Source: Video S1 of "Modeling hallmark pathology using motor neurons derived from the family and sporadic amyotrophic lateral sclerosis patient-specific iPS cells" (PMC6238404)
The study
The authors make motor neurons (MNs) from iPSCs of ALS patients (one with TDP43 G298S, two sporadic) and examine TDP-43, neurofilament (NF) and mitochondria in them.

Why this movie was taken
To watch NF and mitochondria in living MN neurites. ALS iPSCs carried a doxycycline-inducible NFL-EGFP fusion in the AAVS1 locus, switched on 24 h before imaging; mitochondria were labelled with MitoTracker Orange. This file is the phase-contrast channel only (filter Ph, 40x, sample label MN-NF-L GFP), a single grey panel; neither fluorescent marker is visible. Companion files give the green channel, the red channel and, apparently, the merge. Which patient line was filmed is not stated. The printed clock runs from 1 s to 18 min 39 s over 101 rounds, about 11 s per round (the methods say every 5 s for 10 min); the file holds 51 frames, so probably every second round. Scale bar 10 µm.

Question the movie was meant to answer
What do the cells and neurites look like in transmitted light, and what, if anything, moves or changes along the neurites during the recording?

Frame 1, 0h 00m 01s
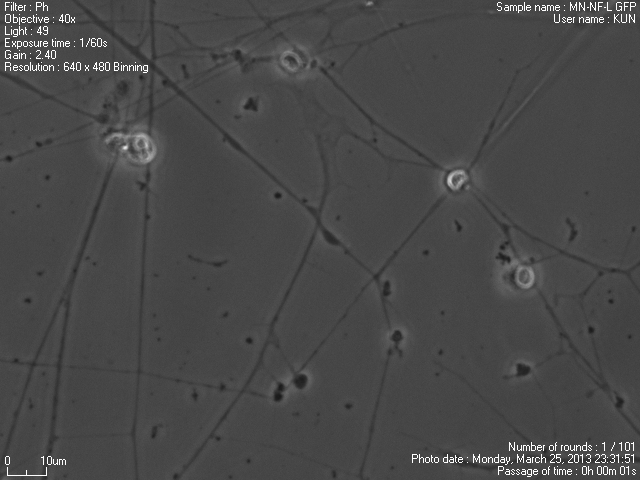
Motor neurons made from an ALS patient's iPSCs have built a sparse network of long, thin neurites, the tracks on which this experiment watches cargo move. Inside such processes, parallel microtubules normally carry mitochondria outward on kinesin and back on dynein, pausing where ATP or calcium buffering is needed. Neurofilaments, the polymers that support axon calibre, travel on the same tracks in short runs between long pauses, so their net movement is slow. Work on ALS links NF accumulation and poor mitochondrial transport to neurite swelling and degeneration. Here NFL-EGFP and MitoTracker are not visible; phase contrast shows only neurite shape and dense organelles or swellings large enough to resolve.

At the start the network looks largely continuous: many neurites run taut and straight for tens of micrometres, cross, and meet at branch-like junctions. The long diagonal neurite carries two large spindle-shaped swellings. In the companion channels of this same field both hold NFL-EGFP and MitoTracker, and the NFL-EGFP signal stops bluntly at the lower one, so that swelling is probably a neurofilament-filled bulb near the end of one axon, with only a thin, NF-poor strand beyond it. Refractile round bodies sit where neurites converge; at roughly 6–8 µm by the scale bar they are small for motor neuron somata, so they may be small or shrunken, possibly dying, cells. Dark granules and fragments off the neurites are probably debris from earlier cell loss. Transport cannot be judged from one frame.

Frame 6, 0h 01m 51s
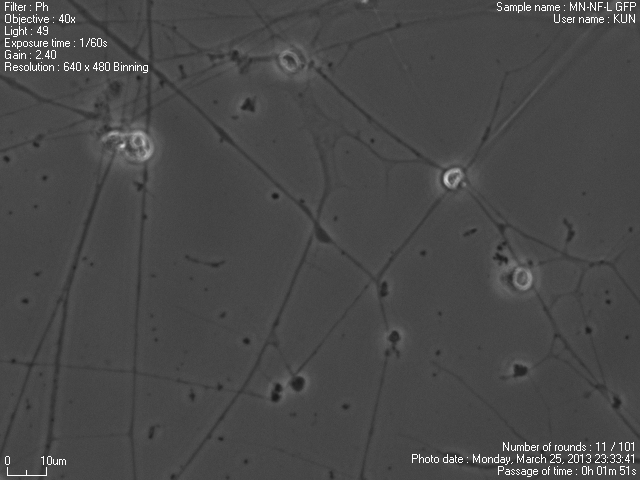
The diagonal axon is starting to be drawn along its length, while neighbouring neurites adjust under tension and the network stays connected. The upper spindle moves about 3 µm away from the crossing, and the large lower swelling creeps about 2 µm the same way, which brings it up to the crossing. Both head away from the axon's blunt NF-filled end, so a shared pull on the axon is likely, though two organelle packs moving separately would look similar at this stage. At 0.02–0.03 µm/s this is far slower than a fast mitochondrial run. The swelling beside the paired round bodies also backs away from them by about 3 µm.

In the branched neurites at the right, neighbouring junctions have shifted a few micrometres toward the round bodies, more than the field's slight drift explains. Probably actomyosin contraction, or altered adhesion at branch points, is redistributing pull.

The small fragment that keeps changing orientation lies off the neurites, so it is probably loose debris jostled by fluid, not cargo.

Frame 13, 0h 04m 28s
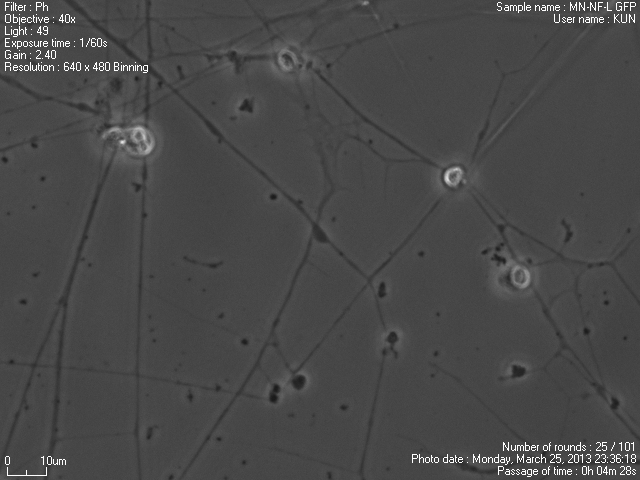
The diagonal axon is being stretched, pulled from its upper part while its NF-filled lower swelling stays held at the crossing. The upper spindle creeps about 2.5–3 µm further away, but the lower swelling hardly moves beyond drift, so the gap between them widens from about 35 to 38 µm. The granule beside the upper spindle keeps its place on the dish; it is probably stuck there rather than part of the moving axon. From about 3:20 a darker segment leaves the next crossing beyond the lower swelling and runs toward it along the thin strand at roughly 0.1 µm/s. This could be a small cargo, or the slender true tip of the axon letting go and retracting.

The neurite descending to the crossing bends into a sharp kink beside a fine side process, so it has probably lost tension or been caught there. Around the lower right round body, one branch point slides about 3–4 µm away from it, so pull is not consistently toward the bodies. In other cultured axons, such zipping and unzipping reflects adhesion competing with tension (PMC5478281).

The paired round bodies shift about 1.5 µm with their attached neurites and keep intact outlines, so they are being pulled or are contracting, with no visible fragmentation.

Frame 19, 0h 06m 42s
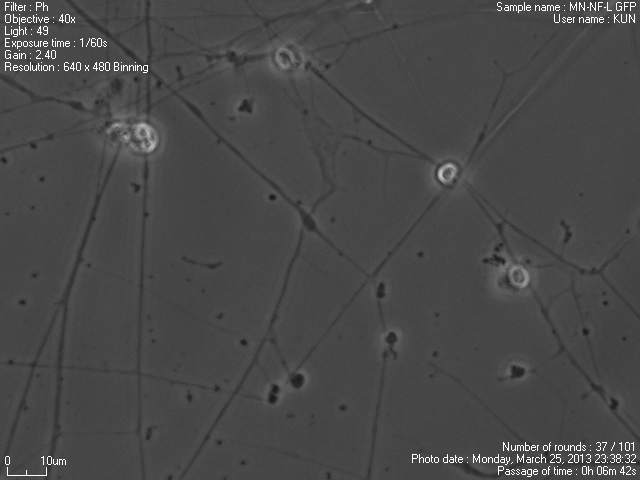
The lower swelling lets go and follows, so the diagonal axon is now sliding or retracting along most of its visible length. The upper spindle travels about 6–7 µm, at roughly 0.05 µm/s, slower than a typical fast mitochondrial run. The lower swelling, nearly stalled before, advances 4–5 µm the same way and drags the crossing junction with it by about 1.5 µm. Their gap peaks near 39 µm, which still fits an elastic axon stretched before its lower end comes free.

Beyond the lower swelling, the darker segment reaches it and the strand left behind becomes much fainter, starting from the far crossing. Probably a slender axon tip has withdrawn, leaving a thinner neurite or retraction fibre on the same path; a small cargo passing through is less likely to leave the strand thinner. Phase contrast cannot say what detached first.

Elsewhere, the branched neurites at the right straighten and two of their junctions draw closer together, consistent with zipping under tension. The paired round bodies and the upper right one shift about 1.5 µm but remain attached, so the network is remodelling without visible breakage.

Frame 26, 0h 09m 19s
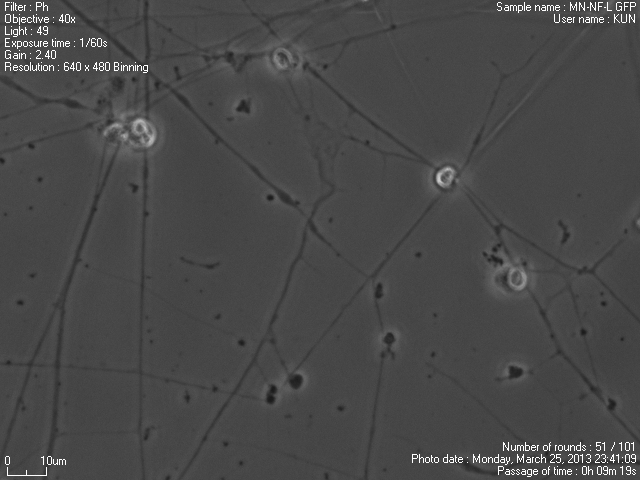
The large lower swelling has pulled clear of the crossing and retracts up the long diagonal neurite toward the other spindle. It covers about 7–8 µm (roughly 0.05 µm/s), passing close to a small granule that stays put off the neurite. The junction left behind hardly moves, and a thin, continuous neurite still runs from it to the swelling.

The upper spindle goes the same way but only about 3.5 µm, so the gap shrinks back from 39 to about 35 µm, as if the stretched axon recoils once its end is free. Smaller dark thickenings between the two swellings also move the same way. In the companion MitoTracker channel, mitochondria spaced along this shaft follow nearly parallel paths. Shared movement of shaft, organelles and end bulb fits an axon retracting over a fixed neighbour better than two organelle packs hauled along microtubules; other work uses docked mitochondria in the same way to reveal bulk movement (PMC5544698). An actin-rich wave could match the speed (2–3 µm/min), but such waves run mainly toward the neurite tip (PMC5741660), and this runs away from the NF-labelled end.

At the right, two neighbouring branch points have drawn closer together, probably by zipping. A refractile body at the field edge beside their neurite has probably been brought into view by drift. No neurite visibly breaks.

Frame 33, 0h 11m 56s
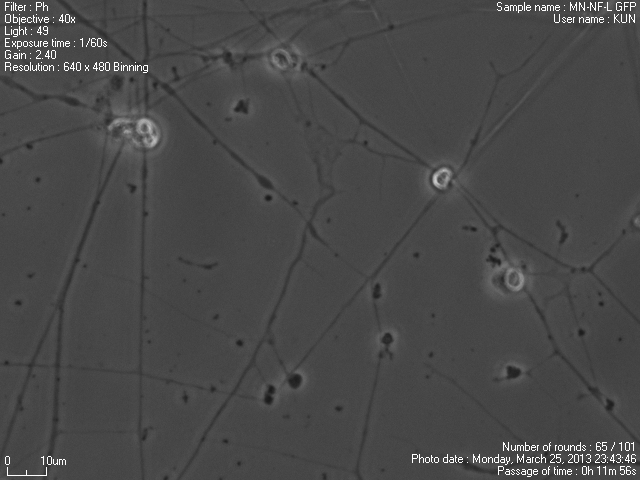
The diagonal axon keeps retracting away from the crossing, then slows toward the end of this interval. After allowing for slight field drift, the lower swelling covers about 6 µm (0.04 µm/s on average) and becomes more compact, while the upper one covers 4–5 µm, so the gap narrows only a little. Smaller thickenings on the shaft between them shift the same way, which again favours the axon moving as a unit. The junction behind and a small bead beside the shaft stay nearly fixed, so they probably belong to the dish or to a second neurite that the axon slides past. Actomyosin contraction or stored tension further up the axon could supply the pull, but nothing here reports it.

The paired round bodies shift 1–2 µm; the smaller flattens and crowds against its partner, probably from neurite pull or contraction. At the lower right, the fine process between the neurite and the dark triangular body, present since the start, remains attached. A fragment leaving the nearby debris cluster travels off the neurites, so it is not axonal cargo.

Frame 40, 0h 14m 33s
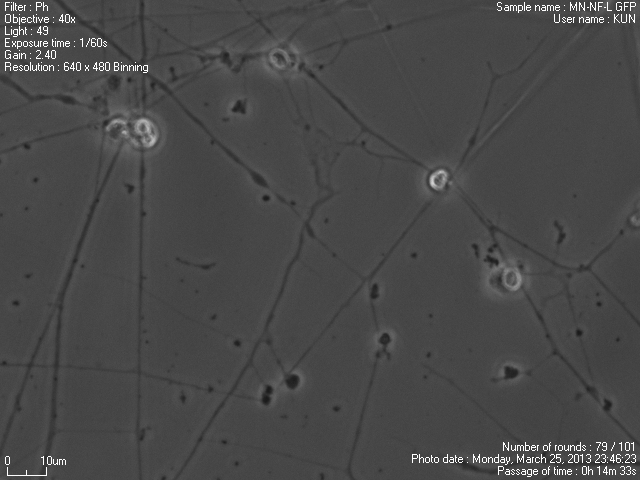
Retraction of the diagonal axon has nearly stalled. After allowing for field drift, both swellings advance only about 1–1.5 µm in the same direction (roughly 0.01 µm/s, against 0.04 before for the lower one), with their spacing unchanged and the lower one keeping its spindle form. Slowing together, without reversal, fits an axon whose stored tension is largely spent or whose shaft has found new adhesion. Loss of motor drive by two separate organelle packs would need a coincidence.

The smaller of the paired round bodies rounds up again and separates slightly from its partner, so its flattening was reversible, probably changing pull or contractility rather than progressive collapse.

Tension still shifts locally: a branch point beside the upper right round body appears to slide about 2 µm toward it, and the lowest central neurite swings sideways. The fine process to the dark triangular body persists, supporting a stable attachment. No neurite visibly breaks.

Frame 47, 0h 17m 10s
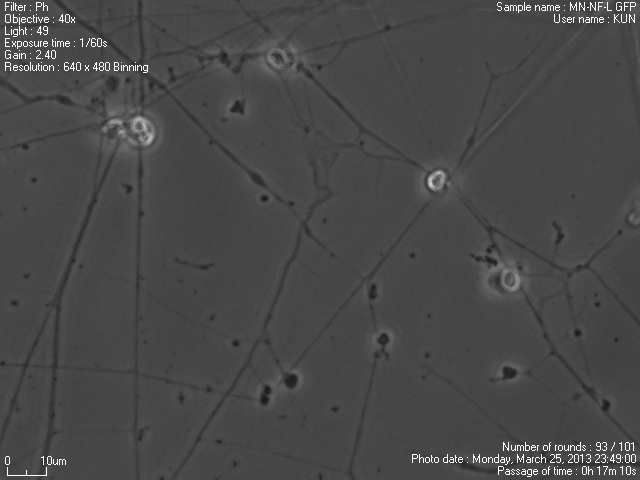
The diagonal axon stays paused in its retracted position. After allowing for field drift, the lower swelling holds its place and spindle form, and the upper one creeps by less than 1 µm, so the slowdown has become a stop with no reversal. The axon has neither re-extended nor recoiled further, which fits tension now balanced by adhesion. The lower swelling does not shrink or disperse, as expected of a bulb packed with neurofilaments and organelles rather than a passing wave.

Elsewhere, the network makes only small adjustments. The paired round bodies and the neurites below them shift together by roughly 0.5 µm beyond drift, and the spindle on the neurite beside them moves about 1 µm outward, probably through shared tension. The crossing junction also shifts slightly and looks slimmer, perhaps as strands realign. The fine process to the dark triangular body persists. The fragments beside the lower right round body rearrange off the neurites, so they are probably loose debris. No neurite visibly breaks.

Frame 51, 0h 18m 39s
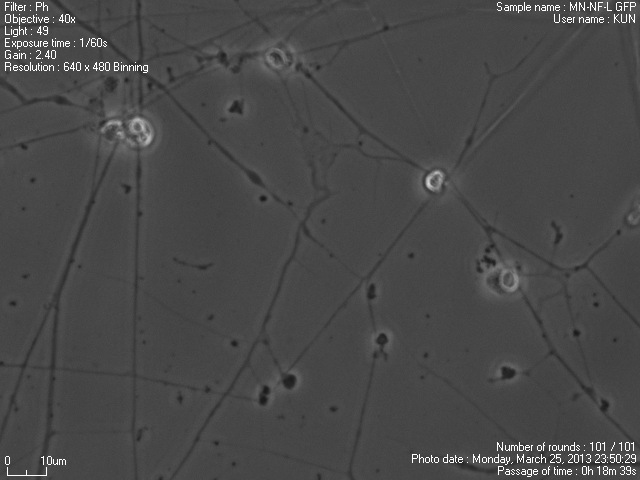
The motor neurons end the recording in a quiet phase. The diagonal axon does not resume retracting: beyond drift, both swellings shift by about 0.5 µm or less, near the measurement limit, and the lower one keeps its spindle form. It has now held still for about four minutes with no reversal, so pull and adhesion along this axon seem balanced, and no growth cone re-forms at its blunt end as far as phase contrast can show.

The paired round bodies, their attached neurites and the fine process to the dark triangular body hold steady too. The fragments beside the lower right round body fold from an extended chain into a compact cluster, probably as loose debris.

Over nearly 19 minutes, the network remodels by local tension without visible breakage, while one axon with its swellings withdraws about 22 µm and then stops. The companion channels of this field place NFL-EGFP and mitochondria in both swellings, but whether the retraction or the swellings reflect ALS requires control neurons, and neurons imaged with less light.

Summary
Motor neurons grown from an ALS patient's iPSCs extend neurites whose microtubules carry cargo, while adhesion and actomyosin tension set the network's shape. At the start, round bodies linked by taut processes form a sparse network. Over the first 6.7 minutes branch points slide and neurites zip together, probably through changing pull and adhesion.

The main event is on the long diagonal neurite, where one axon appears to retract. The companion NFL-EGFP channel of this field shows the axon ending bluntly in the lower swelling. The upper spindle moves first, while the lower swelling is held at the crossing until about 4:28, so the gap between them widens from about 35 to 39 µm. A darker segment then withdraws along the thin strand beyond, the lower swelling comes free, and the gap shrinks back to about 35 µm by 9:19. Both swellings travel about 22 µm in all, at up to 0.05 µm/s, slow near 12 min and stop after 14:33. Thickenings and mitochondria between them keep nearly parallel paths, so the axon moves largely as a unit past fixed neighbours. The traced neurites show no visible breakage, and the round bodies keep their outlines.

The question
The movie answers this mostly. In transmitted light the neurites are thin, mostly continuous and sometimes swollen, and small refractile bodies sit where they meet. Whether these are healthy somata is uncertain. What clearly moves is the diagonal axon with its two large swellings, best seen by comparing 4:28, 9:19 and 14:33; the frames at 14:33 and 18:39 show the slowdown and stop. Branch points also rearrange, mainly before 9:19. Phase contrast alone cannot identify NF or mitochondria; the companion channels place both in the swellings. The movement runs away from the blunt NF-labelled end, so it is probably toward the soma, which is not traced. Nothing here shows that it is ALS-specific, because there is no control line.

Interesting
1. A second swelling, on the neurite left of the paired bodies, backs away from them by about 5 µm before 4:28, about 2 µm more by 9:19, then slowly. In the companion channel it too is blunt-ended and bright with NFL-EGFP. Two retracting ends suggest a shared cause. The NFL-EGFP channel used 3 s exposures, and blue light can make neurites retract (PMC6890775), but the retraction slows while imaging continues. Confidence is moderate for the movement, low for the cause. Test by filming in phase contrast alone, then with graded light.

2. The strand beyond the lower swelling fades, beginning at its far crossing, around the time the swelling comes free. The axon's slender tip may have detached and withdrawn, releasing the stretched shaft, or the distal axon may merely have thinned. I am confident of the fading, not the cause. Test with sparse membrane labelling and an actin reporter, or laser cutting of the tip.

3. The neurite descending to the crossing develops a sharp kink by 4:28, which persists to the end, while the lacy web above it reshapes. It may have lost tension or been caught by a side attachment. Confidence is moderate for the kink, low for the mechanism. Test with blebbistatin, laser cutting and adhesion markers.

